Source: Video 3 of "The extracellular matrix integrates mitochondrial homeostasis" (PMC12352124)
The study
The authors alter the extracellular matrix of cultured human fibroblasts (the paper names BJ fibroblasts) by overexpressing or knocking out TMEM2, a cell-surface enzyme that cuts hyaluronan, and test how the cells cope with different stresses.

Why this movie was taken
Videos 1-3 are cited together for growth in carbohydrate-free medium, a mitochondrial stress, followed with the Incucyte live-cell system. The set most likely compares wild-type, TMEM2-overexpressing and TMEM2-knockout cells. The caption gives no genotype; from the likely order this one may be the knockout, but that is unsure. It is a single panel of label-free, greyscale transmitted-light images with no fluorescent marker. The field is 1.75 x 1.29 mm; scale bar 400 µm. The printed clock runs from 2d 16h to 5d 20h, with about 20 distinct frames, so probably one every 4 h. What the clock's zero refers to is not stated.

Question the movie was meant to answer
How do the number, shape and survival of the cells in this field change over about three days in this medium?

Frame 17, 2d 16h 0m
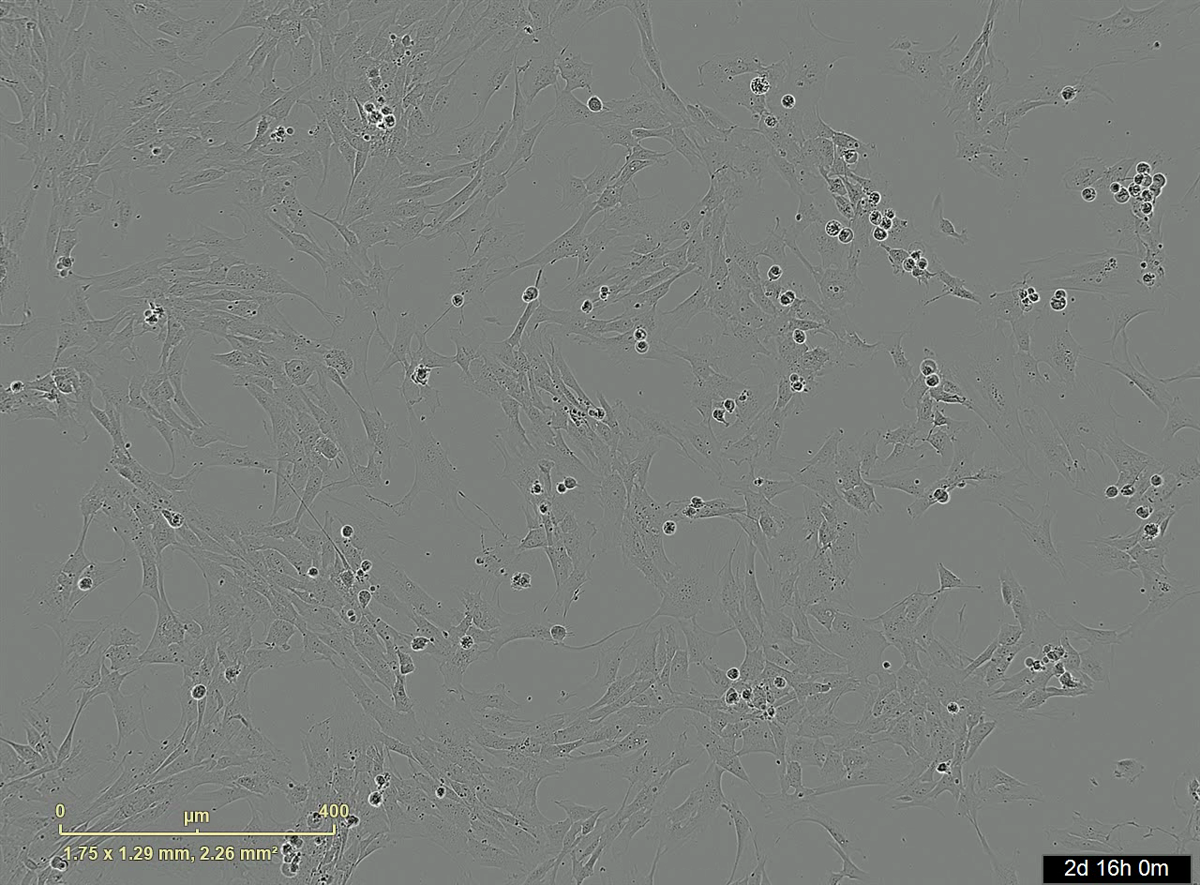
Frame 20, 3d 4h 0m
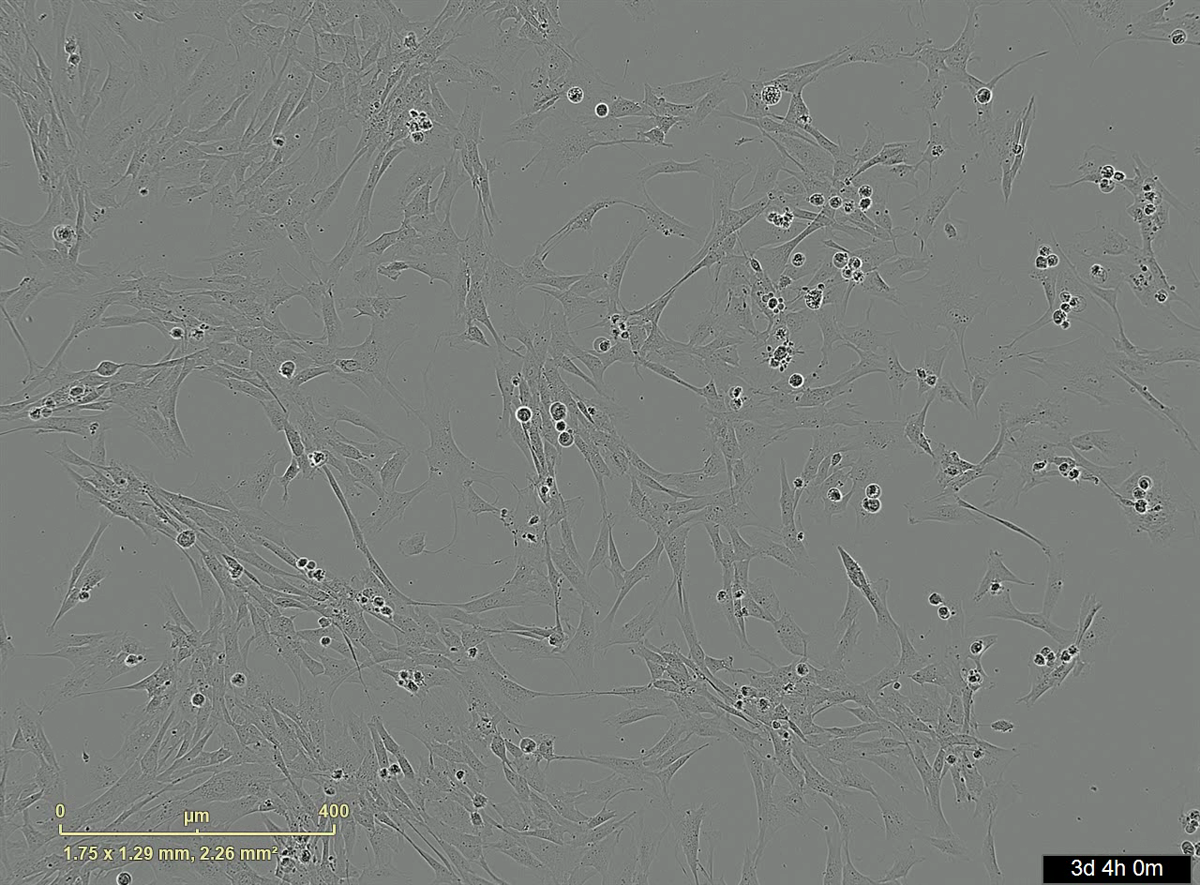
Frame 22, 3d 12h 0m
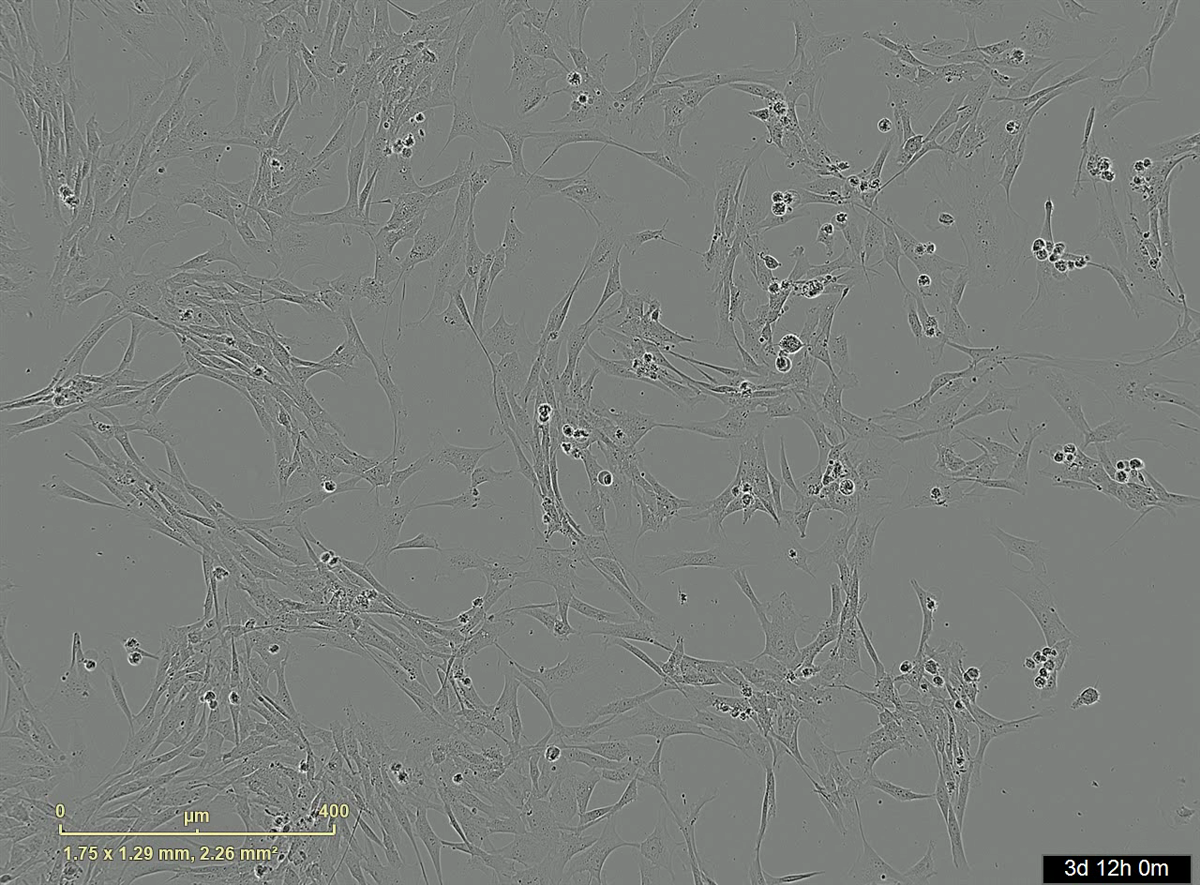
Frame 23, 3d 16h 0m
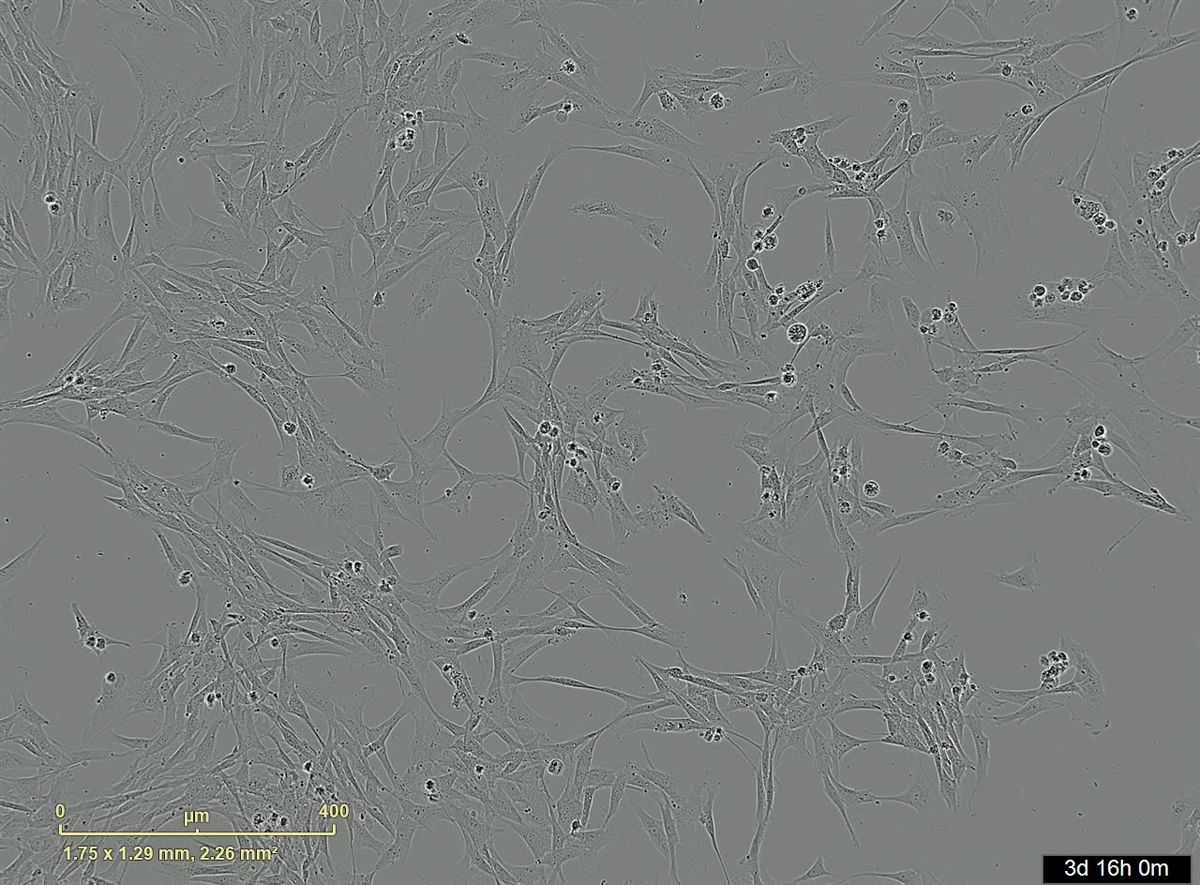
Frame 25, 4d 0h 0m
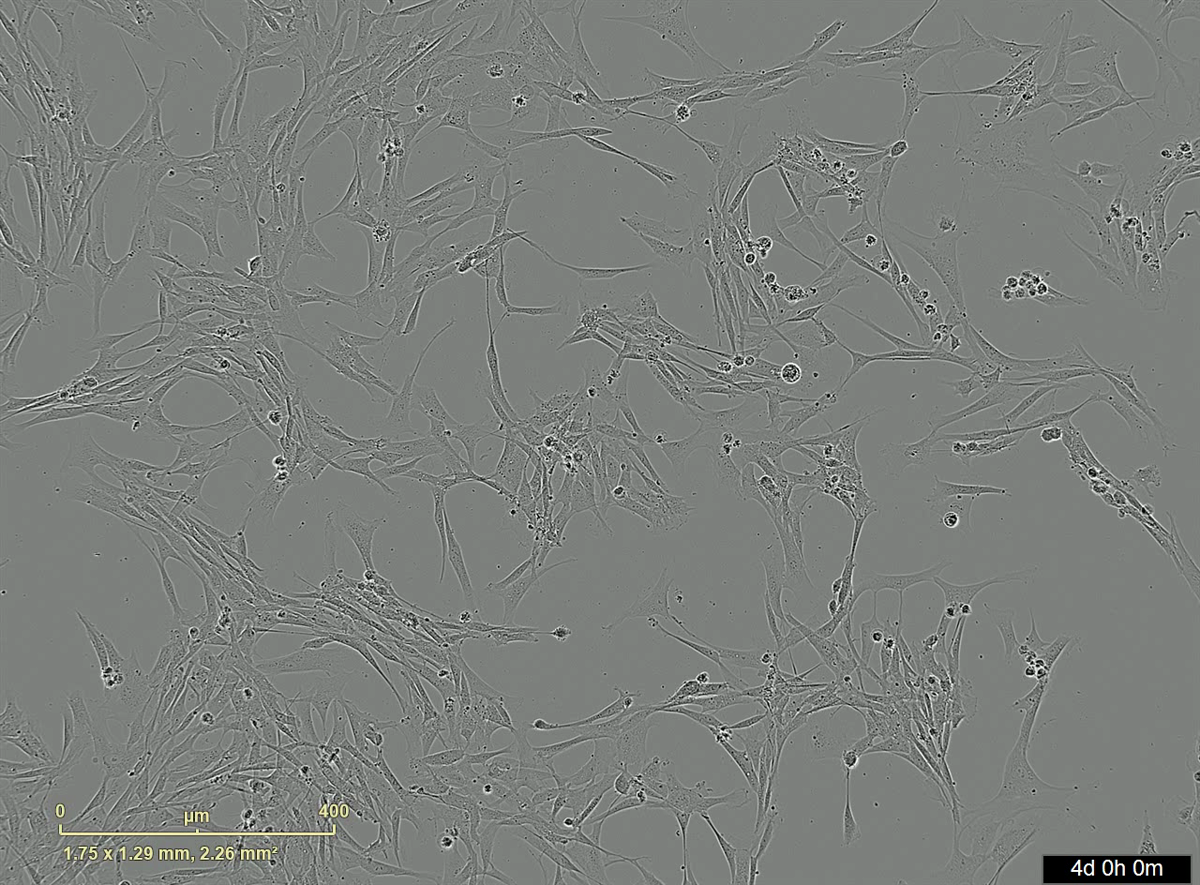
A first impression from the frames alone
Rounding stops at a minority, and the same culture then regains ground in the same medium. Seen: many cells round up by 2d 16h, the number peaks near 3d 0h, and no second wave follows. Coverage measured in the notes drifts from about 78% to 73% by 4d 8h, then climbs to about 87% at 5d 20h. Known: without carbohydrate, fibroblasts depend mostly on respiration of amino acids and fats. Inference: steady ATP failure should keep killing, so a wave that ends by itself suggests a mixed population (proliferating or less respiratory cells die first), survivors that adapt, or nutrients and matrix supplied by the dead. Nothing in the background explains why death is partial or why recovery starts without rescue.

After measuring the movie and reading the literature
Starved fibroblasts round up, then cover refills
In this one field of fibroblasts without sugar, cells round up in a single wave (89 counted at its peak), the rest narrow into spindles and then cover the dish again; the paper's own wild-type growth curves already show such a dip or pause followed by a rise.

Three tests that the reader's interpretation needs cannot be run on this movie: a genotype label, a death marker and a count of nuclei. What follows is one field in one movie.

Fibroblasts without carbohydrate must make most of their energy by respiration. Here rounded cells are few until 48 h, rise from 52 h, peak at 89 by automated count at 72 h, then stay near 45-61 after 104 h with no second wave. The same detector finds several hundred in Video 1 and 2-15 in Video 2, so it sees both extremes. The count is relative, and the rounded fraction is unknown because the total was not counted.

Coverage climbs to 80%, slips to 76% at 4d 8h and ends at 90%. The slip is weak: 9 of 24 tiles rise during it, it lies mostly at the edges, and a stricter mask shows no sustained fall, because survivors narrow and gain contrast. The later rise is robust: 24 of 24 tiles, all thresholds. Close up, flat cells pull into spindles and strands, leaving gaps that spindles later enter and spread over, with granular clumps attached. Whether cell number rises is untested.

The background guessed knockout. The comparison favours wild type, at about 75%: Video 1 collapses like the overexpressing curve of Fig 1F, Video 2 grows like the knockout curve, and this movie pauses and recovers. Against this, the movie runs some 20 h later than the plot, ends at higher coverage than Fig 1F wild type, and overexpressing cells in S5I also partly recover.

Novelty is settled by the source paper: 3 of 3 wild-type carbohydrate-free curves that I viewed, Fig 1F, S1H and S5I, show a dip or pause and then a rise. The passages read do not comment on it. Figs 2, 4-6 and Supplementary Figs 2-4 and 6 were not opened; the panels cited with this video were.

The reader's causes cannot be separated. Adaptation leads by analogy: fibroblasts in galactose raise oxygen use within a day (PMC12598107), although they enlarge rather than narrow. Killing in galactose of respiration-deficient fibroblasts is variable and eased by density (PMC6235972). The argument that energy failure should keep killing is not compelling: if amino acids meet demand once some cells are lost, death can stop (inference). The observation holds; it is already plotted; what the survivors changed remains unknown.

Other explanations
Causes can overlap; likelihoods are judgements, not measurements. 1) Vulnerable cells die first in a mixed population: fits a wave that ends; no prior difference was measured (25%). 2) Survivors adapt towards respiration: fits the delay; fibroblasts in galactose nearly double oxygen use within 24 h (PMC12598107), but those cells enlarge while these narrow, and respiration was not measured here (35%). 3) Lower demand or nutrients from dead neighbours: clumps persist beside survivors; uptake not seen (10%). 4) Recovery is only spreading or immigration with flat cell number: not excluded. Immigration alone is less likely since central tiles also rose, 81.9% at frame 27 to 93.0% at frame 37, but edges rose more, 73.4 to 88.7% (25%). 5) Unrecorded medium change: no step seen, and repeated curves argue against a one-off (5%). 6) Segmentation artefact: can explain much of the shallow dip, not the rise. 7) The field is knockout: Fig 1F knockout shows no dip, but the captions cannot exclude it (about 15%).

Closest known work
PMC12352124 (source; opened): wild-type curves already show dip or pause then rise. Left as new: only the rounding count, the single-wave timing and the narrowing of survivors in one field, without a cause. PMC6235972 (opened by passages): in galactose, control fibroblasts proliferate while complex I-deficient Leigh fibroblasts die variably, less at higher seeding density; no dip-and-recovery course in the passages read. PMC12598107 (opened by passages): fibroblasts in glucose-free galactose medium proliferate less and raise oxygen use; supports adaptation, but reports enlargement and a gradual change of medium. PMC7048872 (not opened, abstract): cancer cells feed on necrotic debris; a lead only.

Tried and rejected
Medium change as a jump in frame difference or loss of rounded cells: none seen. Registration to detect plate handling: unusable, locked by the fixed scale bar in one run and erratic even before stress in the other. Edge-only recovery: centre rises too, though less than the edge. Matching S1J masks to the movies by eye: not the same fields. Threshold dependence: removes most of the dip, not the rise. Nuclear count: not attempted as a measurement, since nuclei cannot be resolved reliably in dense strands. Literature searches for a fibroblast dip-and-regrowth course gave nothing closer.

